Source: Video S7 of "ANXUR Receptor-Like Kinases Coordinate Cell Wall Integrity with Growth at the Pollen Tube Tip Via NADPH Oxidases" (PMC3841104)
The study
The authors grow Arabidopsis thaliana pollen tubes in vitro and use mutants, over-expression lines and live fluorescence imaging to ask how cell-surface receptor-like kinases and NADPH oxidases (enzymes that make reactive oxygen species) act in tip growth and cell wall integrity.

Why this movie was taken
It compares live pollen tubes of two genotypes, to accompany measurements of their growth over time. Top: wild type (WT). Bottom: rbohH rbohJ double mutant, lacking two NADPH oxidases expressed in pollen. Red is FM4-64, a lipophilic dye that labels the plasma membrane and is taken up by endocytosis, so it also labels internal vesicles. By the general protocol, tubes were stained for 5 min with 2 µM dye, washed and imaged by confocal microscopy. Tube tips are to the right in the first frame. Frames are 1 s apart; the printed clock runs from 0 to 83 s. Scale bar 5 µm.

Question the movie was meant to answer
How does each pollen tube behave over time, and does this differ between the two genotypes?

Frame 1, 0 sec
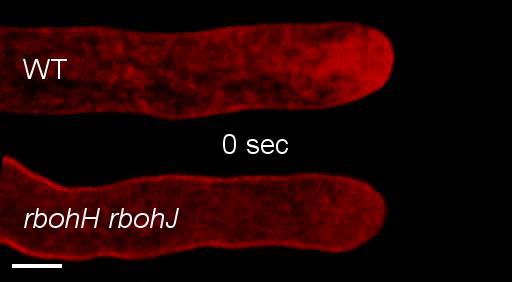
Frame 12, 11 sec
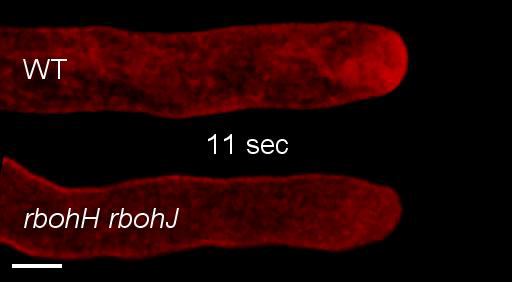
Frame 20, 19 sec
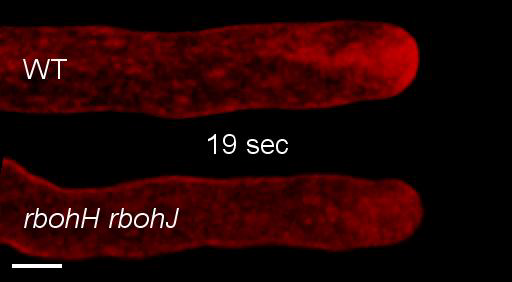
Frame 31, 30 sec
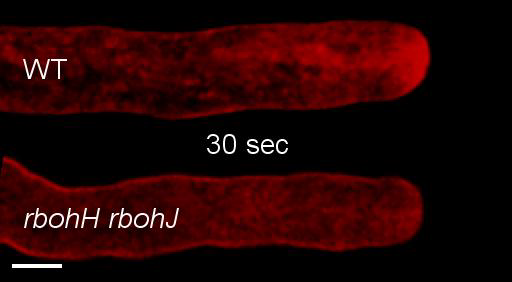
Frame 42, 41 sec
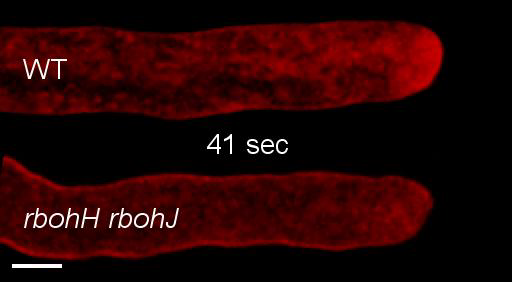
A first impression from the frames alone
The mutant alternates growth surges with near-arrests while the wild type extends steadily. Seen: the mutant tip surges to about 19 s, gains almost nothing until about 33 s, surges again to about 56 s, nearly stops until about 69 s, then accelerates to the end. The wild-type tip never visibly stops. Established: calcium-activated RBOHs make apoplastic ROS that can feed back on calcium and wall properties. Inference: RbohH/RbohJ ROS damps the coupling between secretion and wall yielding. The pattern rests on one tube per genotype and fewer than three cycles.

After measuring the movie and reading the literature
Mutant pollen tubes grow in fits and starts
A pollen tube lacking two reactive-oxygen-producing enzymes covers about the same distance as a normal tube but in surges separated by near-stops, which is what the source paper itself reports and measures in many tubes.

First, the limits: this movie holds one tube per genotype, and no test of wall mechanics, secretion timing or rescue could be run. Our one extra test, linking the vesicle cone to speed, came out against a link.

What is seen is clear. Over 83 s the wild-type tip advances 9.95 µm and the rbohH rbohJ tip 10.6 µm. Wild-type speed stays between 5.4 and 10 µm/min; the mutant's swings between zero and 19. The intervals match the first reader's list: fast to about 19 s, 0.8 µm/min until about 33 s, fast to 56 s, 2.5 until about 69 s, then fast again. Thresholds, drift and repeated frames do not explain it. Sampled as coarsely as Video S6, the contrast is smaller but remains (CV 0.53 against 0.10).

Elsewhere, two of three mutant tubes in Video S6 stall and none of three wild-type tubes do; one mutant tube is nearly steady. The wild-type tube in Video S4 stops near the end in one of two panels, and Fig S8B shows zero-growth steps in wild type. In total, stalls appear in 3 of 4 mutant and 1 of 5 wild-type tubes, all chosen by the authors. The general claim rests on the authors' larger sample: growth-rate variance is higher in the mutant (p = 0.0087) with unchanged mean rate, although the histograms overlap.

The finding is not new. The paper took this movie to show it, writing 'steady and jerky' and, in the legend, 'steadily and unsteadily'. Nearest after the source itself is a review I opened, which describes bursts followed by cessation in this mutant and ROS as a speed regulator, citing Lassig and colleagues (2014), which I could not open.

The cause is untested here. Unsteady calcium entry, a weak wall in tubes prone to burst (about 80% of germinated mutant pollen), or loss of coupling between secretion and yielding would look alike. Table S1 shows similar fluorescence recovery in the mutant background, which gives no support to a change in mean secretion.

At 2 of 2 near-arrests the dye cone leaves the apex and refills. This fails a phase-scrambled test (p = 0.52) that does detect strong synthetic coupling. It stays a weak lead. Verdict: observation confirmed, already the stated point of the movie, low interest.

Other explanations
1) Calcium route (authors' model): ROS steadies calcium entry, and unsteady calcium makes growth unsteady; calcium-gradient variance raised, p = 4e-13. Against: order of cause not shown, and WT HyPer oscillations did not seem to correlate with growth rate. About 0.4; may overlap the first reader's wording. 2) Weak wall: tubes that survive yield and recover mechanically. For: about 80% of germinated mutant pollen bursts, apex narrow or pointed before some surges. Against: no wall data here. About 0.2. 3) Ordinary tube variation or a growth mode also open to Col-0 (PMC5853864). For: the S4 WT tube stops. Against: population statistics. About 0.08. 4) Drift, focus or splicing: under 0.01. 5) Dye or light damage: S6 and S10 show it with YC3.60 instead of FM4-64; about 0.02.

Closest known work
Nearest opened paper: PMC3841104, the source; same genotype, movie and conclusion, with population statistics. PMC4815025 (review, opened): says Lassig et al. 2014 found short bursts of growth followed by cessation in this double mutant, with calcium bursts and altered exocytosis, and ROS as a speed regulator, presumably by rigidifying the apex. PMC7419745 (review, opened): mutant oscillations with calcium bursts and increased wall exocytosis. PMC5853864 (opened): steady, arrested and oscillating modes in Col-0, differs in having no rboh mutant in the passages read. Not opened: Lassig et al. 2014 Plant J ('...act as a speed control to dampen growth rate oscillations...'), not found in the collection; PMC4001369 (Kaya 2014), not available. Left as new: only the timing of the stalls in this one tube.

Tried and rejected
Drift, threshold and splicing artefacts. A regular period: only two peaks. Tip width against speed: r about -0.5 in the mutant with a drifting trend, not used. Apical dye against speed: not beyond chance; positive control passed. First tracking of the S2 over-expressing tube failed (zero speed) and was redone with text masked: mean 0.96 µm/min, range -0.07 to 2.4, a slow tube, so not a control for steady growth.

